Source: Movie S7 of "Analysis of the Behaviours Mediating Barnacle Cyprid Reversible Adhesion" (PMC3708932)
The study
The authors use high-magnification light microscopy and high-speed photography to film live cypris larvae (cyprids, the final larval stage) of the acorn barnacle Semibalanus balanoides as they explore surfaces. Cyprids walk on paired antennules, whose third segments bear adhesive discs.

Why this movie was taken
It is a higher-magnification sequence of a behaviour also filmed in Movie S6. One wild-caught cyprid was kept per chamber, in 200 µl filtered seawater, with clean unmodified polystyrene surfaces. Transmitted light, no stain or fluorescent marker; grey levels only show optical contrast. Single panel with a round field of view. The microscope was inverted (60x objective), so the chamber base is seen from below and the walls in side profile; the caption does not say which view this is. Captured at 500 frames per second; the file has 33 frames, and whether any were dropped is not stated. No clock or scale bar, and no structures labelled.

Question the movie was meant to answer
How does the cyprid move in relation to the surface over the sequence?

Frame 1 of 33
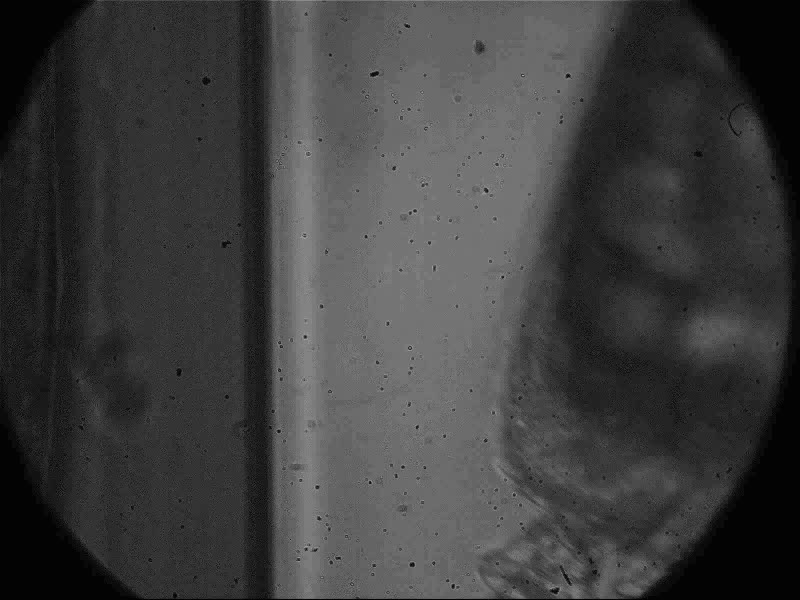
A barnacle cyprid is a non-feeding larva whose remaining task is to choose a permanent attachment site on stored reserves. A bivalved carapace encloses its body; paired antennules extend from the front, and six pairs of thoracic limbs beat at the rear to drive swimming. From other work, walking depends on temporary adhesion: each antennular disc, on the third segment, carries fine cuticular villi and a proteinaceous secretion. The discs attach and release alternately, while sensory setae sample the surface. Permanent cement comes later, from separate glands. At 2 ms per frame if none were dropped, the 33 frames span only about 64 ms, enough to follow one rapid approach, contact or departure rather than a long search.

Here the cyprid appears to be free of the surface, with open seawater between its carapace and the straight edge, which is probably the chamber wall in profile. The dense body has a sloping carapace margin, and folded, translucent structures emerge beyond its lower end. In the lower-magnification film of the same behaviour (Movie S6), cyprids meet the wall head first with the antennules leading and the thoracic limbs at the far end, so these structures are probably antennules. The pale regions in the body would suit oil cells, which lie mainly in the anterior part of a related cyprid (PMC3364257). No disc is seen touching the wall. One frame cannot show whether the larva is swimming, drifting or still.

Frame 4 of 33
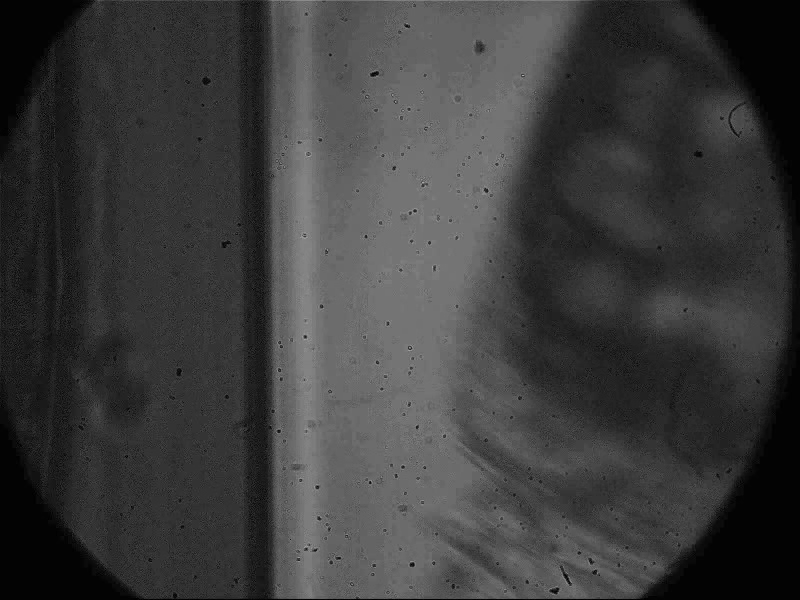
The cyprid is moving bodily toward the wall, and it is speeding up. Over about 6 ms, if no frames were dropped, its carapace margin, the paler regions inside the body and the translucent structures all shift together, toward the wall and about two-thirds as far along it. The wall stays still, so the larva itself is moving. Its step per frame roughly doubles across the interval, and by the end the translucent structures smear into streaks along the direction of travel. That is motion during the exposure, not a change in their form.

Slow drift would not be expected to build up this abruptly, so the larva is being driven by a force, probably a backward sweep of the thoracic limbs, which from other work powers cyprid swimming. In Movie S6 such a sweep accompanies the lunge toward the wall. No stroke is in view here, and an antennular pull or push outside the field remains possible. Seawater still separates the visible body from the wall, and no disc is seen making contact.

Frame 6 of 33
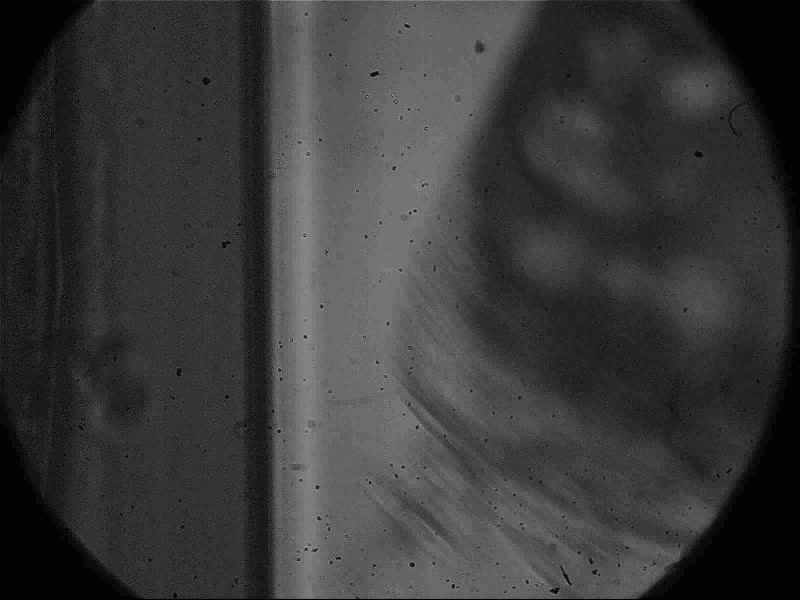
The cyprid continues its rapid travel toward the wall over about 4 ms and is still gaining speed, though less steeply than before: its last step is about a third longer than the step that ended at frame 4. The carapace margin and the paler regions inside the body move together. The path is also becoming more oblique, so that in the second step the body moves about as far along the wall as toward it. The lower translucent structures advance further than the upper body because the larva is pivoting slightly, by a degree or two per frame, though the appendages could also be swinging relative to the carapace.

A larva about a millimetre long has some inertia, but continued gain in speed against water drag means that thrust has not ended. The source lies outside the field, and a thoracic limb stroke remains the likeliest. The streaks below the body still run along its line of travel, so much of their straightness is smear of the folded appendages. Water still separates the nearest visible part from the wall, so there is no sign of adhesion.

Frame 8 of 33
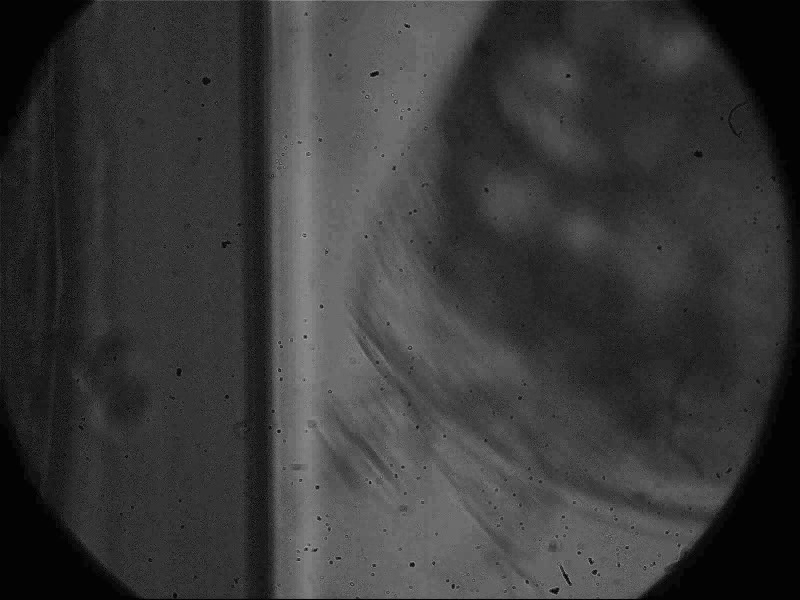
The cyprid keeps travelling fast, but its path is bending: over these two steps, about 4 ms if no frames were dropped, the body moves somewhat farther along the wall than toward it. Speed sustained against water drag suggests that thrust is continuing or has only recently ended. The larva is also pivoting by about two degrees per frame, so part of the bend reflects rotation, perhaps because the push is angled or water resists closer approach to the wall.

The fine parallel lines below the body keep nearly the same arrangement as they travel, so real appendage structures underlie them. Yet the lines have turned along with the path and still lie along it, so exposure smear draws the structures out and makes them look straighter than they are. They are probably antennular discs and setae, since this end leads in Movie S6. They advance with the carapace, so I see no limb stroke. The lowest tips now reach the bright fringe beside the wall, but nothing bends or stops there, and no disc is seen to attach.

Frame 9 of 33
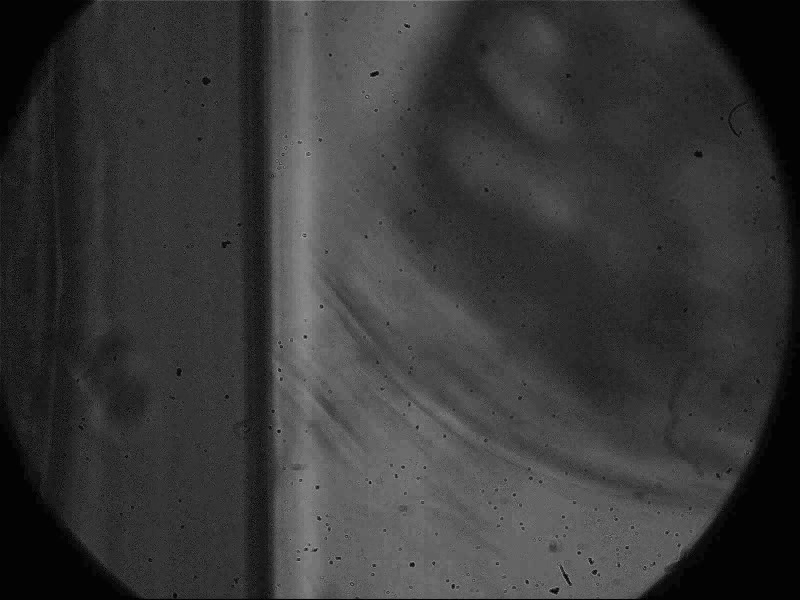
The cyprid has carried its foremost appendage tips to the wall edge while its body advances faster than in the previous steps, so this is the first step in which contact is plausible. Over about 2 ms, if no frames were dropped, the carapace margin and paler internal regions shift toward the wall and along it by roughly similar amounts, so the bend toward wall-parallel travel I described at frame 8 has not continued. The larva is evidently still being pushed, not slowing itself before it lands.

The lowest tips overlap the wall edge without clearly bending or stopping, so they may be brushing the wall or passing it at another depth. If they are antennular, as their place at the leading end suggests, they could be about to sample the surface. No disc is visible, so nothing here shows adhesion.

The long curved outline below the body shifts less at its far end than near the wall, because the larva is pivoting, by about three degrees in this step. The paler regions look more drawn out mainly because this fast step smears them.

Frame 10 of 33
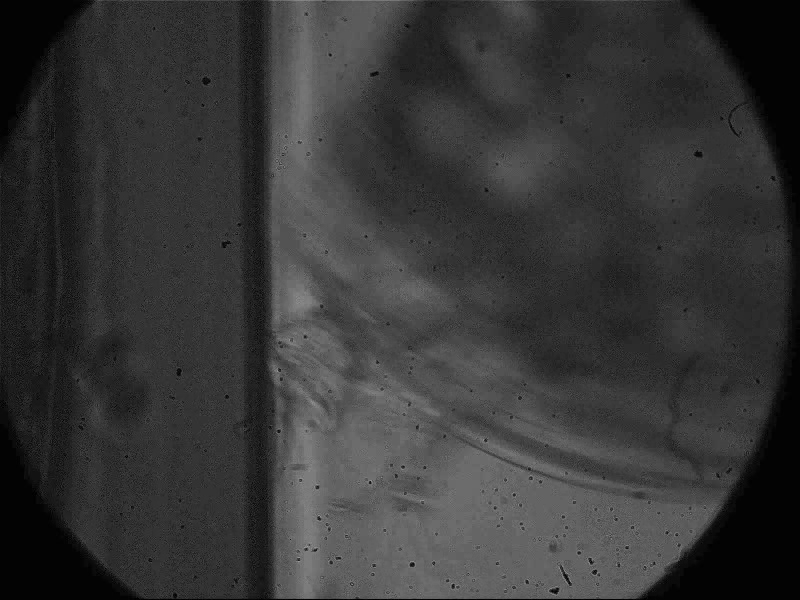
The cyprid's leading appendage has probably struck the wall. In about 2 ms, if no frames were dropped, the straight streaks nearest the wall give way to a compact, folded cluster with curled, finger-like ends pressed along its edge. The body meanwhile makes its longest step of the approach, mostly toward the wall. Structures passing the wall at another depth would have kept pace with it and stayed smeared, so the cluster has been halted by the wall and its folded form now shows. Compression as the body pushes in behind may add to the folding. The cluster resembles the folded structures seen before the approach, so it is probably an antennular tip, meeting the wall as in Movie S6.

Contact has not yet stopped the larva. The far part of the long curved outline and the thin line beside it barely move, which shows relative movement or pivoting between body parts. Some lower streaks now lie more nearly perpendicular to the wall, which suggests that another part of the appendage is swinging toward it. I cannot yet make out an adhesive disc, so this shows collision or touch, not adhesion.

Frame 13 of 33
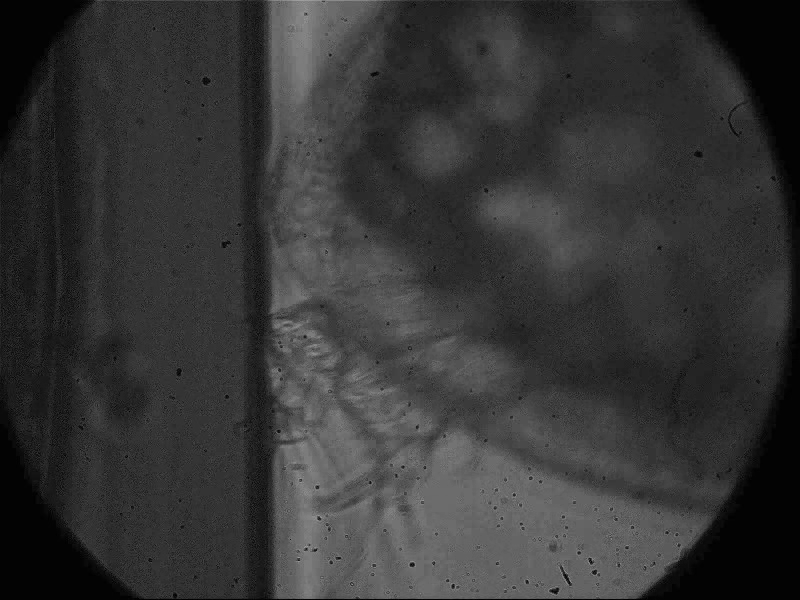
The cyprid has stopped closing on the wall and has an antennule pressed against it. Over about 6 ms, if no frames were dropped, the body first presses a little closer, then reverses and slides back along the wall and slightly away. The folded cluster opens in the first step into a crisp, wrinkled, rounded pad against the wall, joined to the body by what look like jointed segments. Beyond the pad, a curved pair of setae hooks toward the wall and straighter rods splay away from it. The fourth antennular segment carries the same arrangement beside the disc in a film of an antennule attaching (Movie S1), so the pad is probably the villus-bearing disc and the branches its neighbouring setae. I cannot tell whether one antennule or both are in view.

The pad and the hooked setae hold nearly still while the body slides. A fixed contact under a moving body is what an anchor would give, although friction, or a disc merely squeezed between body and wall, could do the same over so few frames. The pad's wrinkles shift by the end, as soft cuticle would under load. Touch brings sensory setae and disc to the surface, but adhesion remains unproven until the contact is seen resisting a pull.

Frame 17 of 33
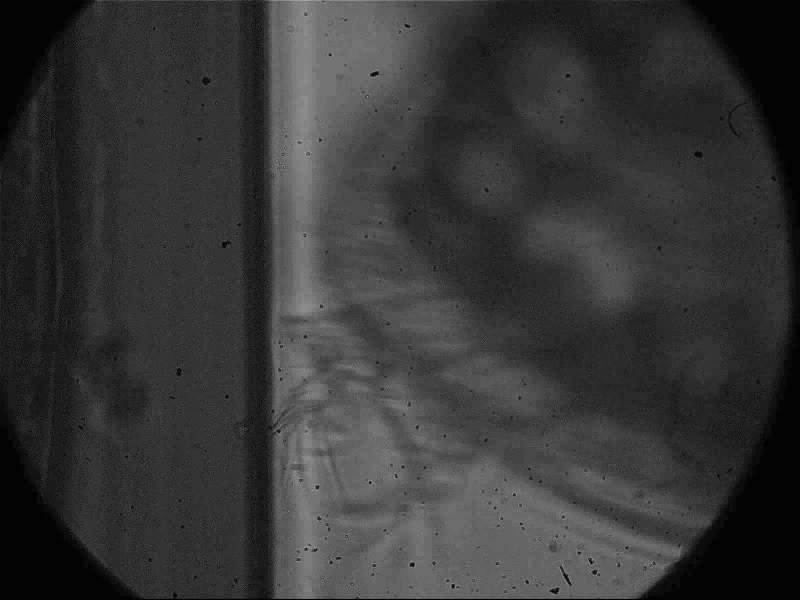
The cyprid is now backing away from the wall, and its broad contact comes away with it. For about 4 ms, if no frames were dropped, the body stays almost in place against the wall while the pad crumples and fine filaments show beside it. Retreat then starts abruptly: the next two steps carry the paler body regions outward by equal, large amounts, and clear water opens where translucent parts had lain against the wall.

The crumpled pad and the hooked setae move outward with the body in the first step of retreat, with no clear lag or stretching. A few curved filaments still converge on one spot at the wall edge, either lightly held or dragging. This is the first pull on the contact, and most of it offers no visible resistance, so contact of the disc here needs little or no adhesion. Change of shape does not argue against a disc, because in Movie S1 the antennular disc is flexible and spreads on contact.

So sudden a start suggests a brief push. In Movie S6 retreat begins as the thoracic limbs are swept forward again, which makes that recovery stroke the likely cause. Elastic rebound of the compressed antennules or their active extension could contribute.

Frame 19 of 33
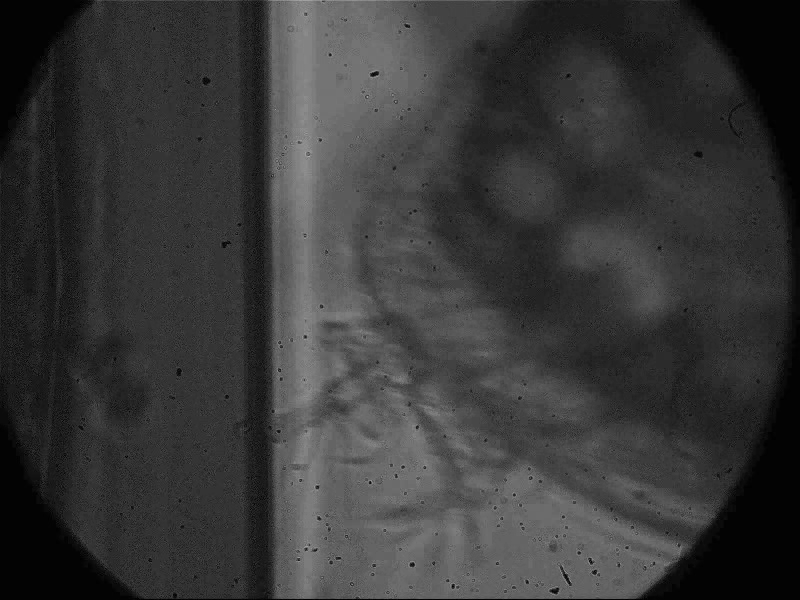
The cyprid keeps backing away from the wall, and its last visible link is now a narrow bundle of filaments, probably antennular setae. Over about 4 ms, if no frames were dropped, the paler body regions retreat almost straight out from the wall. The front of the larva, the hooked setae and the upper cluster withdraw with them, opening clear water. In contrast, the bundle still reaches about the same place at the wall edge, and its arched filaments straighten as the body leaves.

A nearly fixed tip and a straightening shaft mean that the bundle spans a widening gap: it could be weakly stuck, snagged, or simply springing open against the wall as load comes off. The outward step falls by roughly 30% compared with frame 17. A tether could slow the larva in this way, but so would water drag after a brief push, so slowing alone does not show adhesion. The appendage bearing the hooked setae moves off with the body, so I see no separate power stroke.

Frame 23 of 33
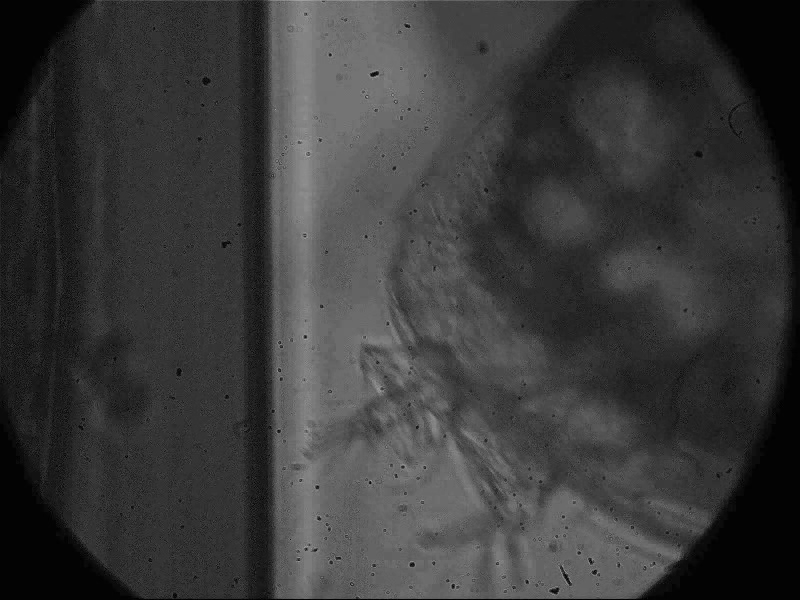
The cyprid has now broken its last visible contact with the wall. The filament bundle lets go within the first few milliseconds, and its tip then travels outward at about the body's pace, leaving clear water at its former contact spot. It shows no obvious recoil, and the body does not spring forward.

The paler body regions instead show outward speed falling to roughly half over about 8 ms, if no frames were dropped, while movement along the wall increases. The slowing was already under way before the bundle let go and continues smoothly through its release. A tether holding the larva back should have allowed it to speed up, and loss of a push should have made it slow more sharply. Neither is seen, so the bundle carried little force. A short push followed by coasting against water drag fits the outward motion, though weak adhesion could have ended unnoticed.

The filament clusters and front surface look crisper and more mottled because the larva is now near its slowest. It also turns by a few degrees. The lower branched appendage withdraws somewhat farther than the body as the larva turns, so it need not be folding actively.

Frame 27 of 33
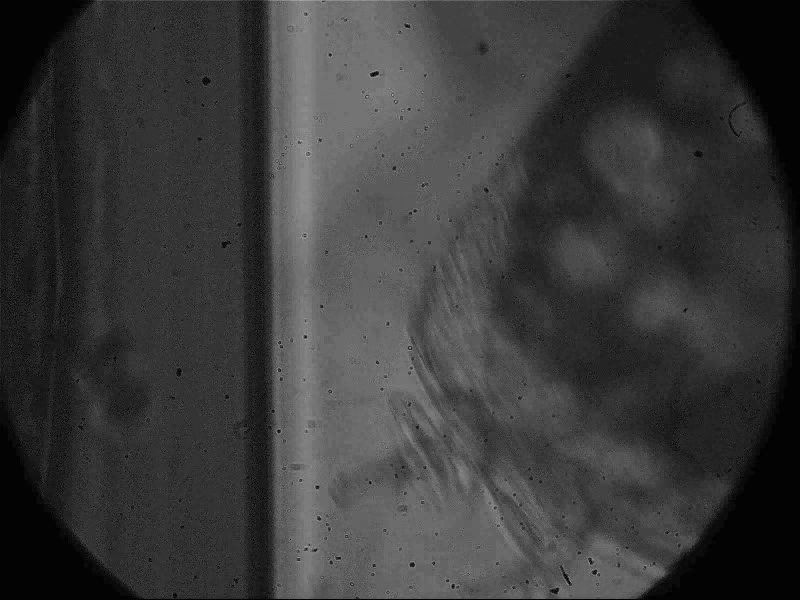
The cyprid is now moving freely away from the wall and is picking up speed again, mainly along the wall rather than straight out. Over about 8 ms, if no frames were dropped, the paler body regions shift nearly twice as far along the wall as outward, and their wall-parallel steps grow by about 40%. Coasting can only slow a body, so the coasting I favoured at frame 23 no longer suffices. A further push, probably from thoracic limbs outside the field, must be acting, while body rotation adds to the displacement of the front.

The larva turns by about five degrees in the plane of view over the interval, opposite to its turn on approach. The striations on its translucent front and the comb-like lines of the formerly looped filaments come to lie close to the direction of travel. Exposure smear therefore accounts for much of this change, and it cannot be read as setae straightening or as rolling. The last bundle to leave the wall travels with the body as a dark, blurred, blunt-ended shape, and no appendage makes contact again. I see no lasting adhesion, and no clear power stroke by the visible appendages.

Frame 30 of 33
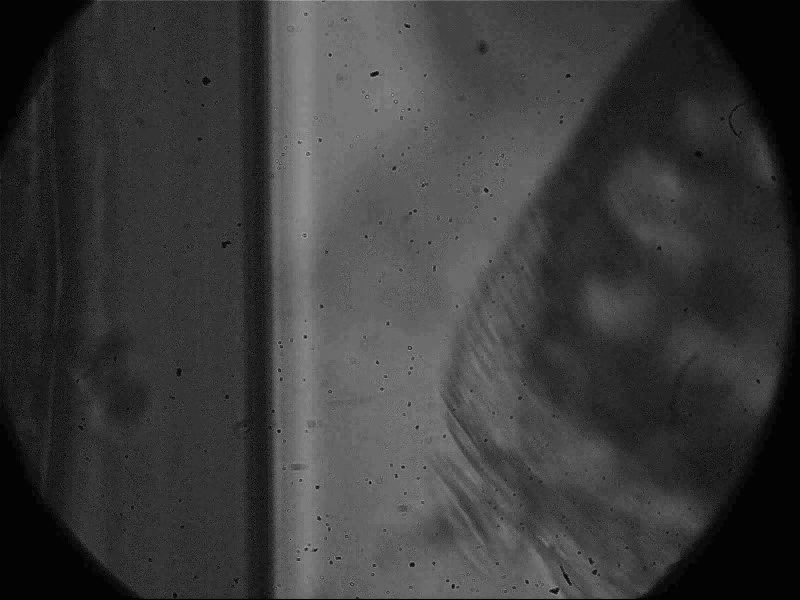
The cyprid keeps leaving the wall, now faster than when it was slowest after separating, with no sign of stopping or re-attaching. Over about 6 ms, if no frames were dropped, the paler body regions shift in fairly similar steps, still farther along the wall than outward, and the outward motion has recovered a little too. A body that has sped up again cannot simply be coasting. Thoracic limb thrust outside the field is the likely source, though water set moving with the larva or rotation about a more distant point could contribute.

The larva continues to turn by roughly a degree per frame, so it is still pivoting as it departs. The striated front and comb of filaments travel with it, and their lines stay along its path, as smear would. The dark, blunt-ended appendage below the comb is the bundle that was last to leave the wall. It moves with the body and fades, probably by tilting or passing out of focus, so its apparent shortening need not be folding. Its place at the leading end suits antennular setae, but no disc is resolved in it. Clear water separates every visible part from the wall.

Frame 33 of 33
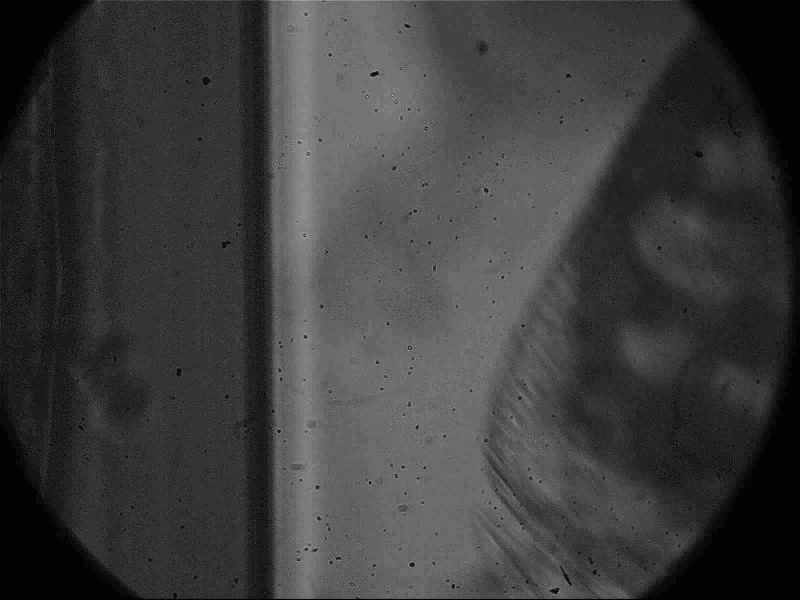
The cyprid continues its oblique departure with no re-attachment, still going somewhat farther along the wall than away from it. Over about 6 ms, if no frames were dropped, the paler body regions, striated front and comb of filaments shift by similar amounts with no slowing, while the larva still turns by about three degrees. The dark, blunt appendage also moves with it and remains faintly visible at the end, which favours loss of focus over folding.

The larva now travels about twice as fast as when it was slowest after leaving the wall. A body this size can keep some momentum for ten milliseconds or more, but coasting cannot double its speed, so a second push acted during the departure. Its source was outside the field and is probably the thoracic limbs.

Across the movie, the larva lunges at the wall, touches it for a few milliseconds with what is probably an antennular disc and its setae, and backs away turning. That fits a touch-and-go bump, in which the antennules sample a surface without being committed to it. The contact came away with the body without visible resistance, so temporary adhesion was absent or too weak to show here.

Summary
A cyprid must test surfaces and leave unsuitable ones before committing to permanent cement. From other work, thoracic limbs power its swimming and antennular discs provide temporary adhesion. Times assume 2 ms per frame and none dropped.

The larva accelerated toward the probable chamber wall from the start and moved fastest just before it was stopped there, as its leading appendages struck (16–20 ms). A wrinkled pad, probably an antennular disc, then lay against the wall beside hooked and splayed setae like those of a fourth antennular segment. The body pressed in, slid back along the wall and stayed close until about 28 ms. Retreat began abruptly, and the pad left with the body. A last setal bundle still reached the wall at 36 ms and was clear by about 40 ms, without recoil. Outward speed decayed smoothly through this release. The larva then sped up again, mainly along the wall, and left obliquely until 64 ms.

No part of the contact clearly resisted a pull, so adhesion was absent or too weak to show. The driving limbs were outside the field. In Movie S6, the same behaviour at lower magnification, limbs sweep back as the larva lunges and forward as retreat begins, so limb strokes are the likely cause.

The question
The movie answers this well for the path. The cyprid moves toward the wall and along it while gaining speed (frames 1–10), touches and is stopped (frames 10–15), backs off abruptly (frames 15–19), loses its last contact (frames 20–21) and departs obliquely, turning, without re-attaching in view (frames 23–33). It makes one short touch-and-leave bump, with no alternating antennular steps visible.

The movie does not show why it moves this way. The disc is identified only by its likeness to one in Movie S1, and most of the body lies outside the field. This clip cannot show repetition, though a larva in Movie S6 makes repeated approaches and retreats at a wall. A sensory purpose is plausible but not measured.

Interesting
First, the larva nearly retraces its path: its front is about as far from the wall in frame 33 as in frame 1, but farther along it and turned by several degrees. A limb-beat cycle is the likeliest cause, given Movie S6; rebound or swinging about a distant attachment is less likely. I am confident of the return and moderately of the cause. Simultaneous wide and close views would test it.

Second, the retreat has two phases: a sudden start that decays within about 16 ms, then a doubling of speed after the larva is already free. That suggests two pushes, with moderate confidence. Filming the thoracic limbs at the same time would show whether each matches a limb movement. The filaments' changes from folded to straight are mostly motion smear and do not reveal a setal stroke.

Third, the probable disc touched the wall and left without lag, and the last bundle released without changing the body's slowing. Contact and adhesion therefore seem separable, with moderate confidence. Force-sensing walls would distinguish pull from push, and staining the wall for footprint protein would test whether the disc left adhesive.

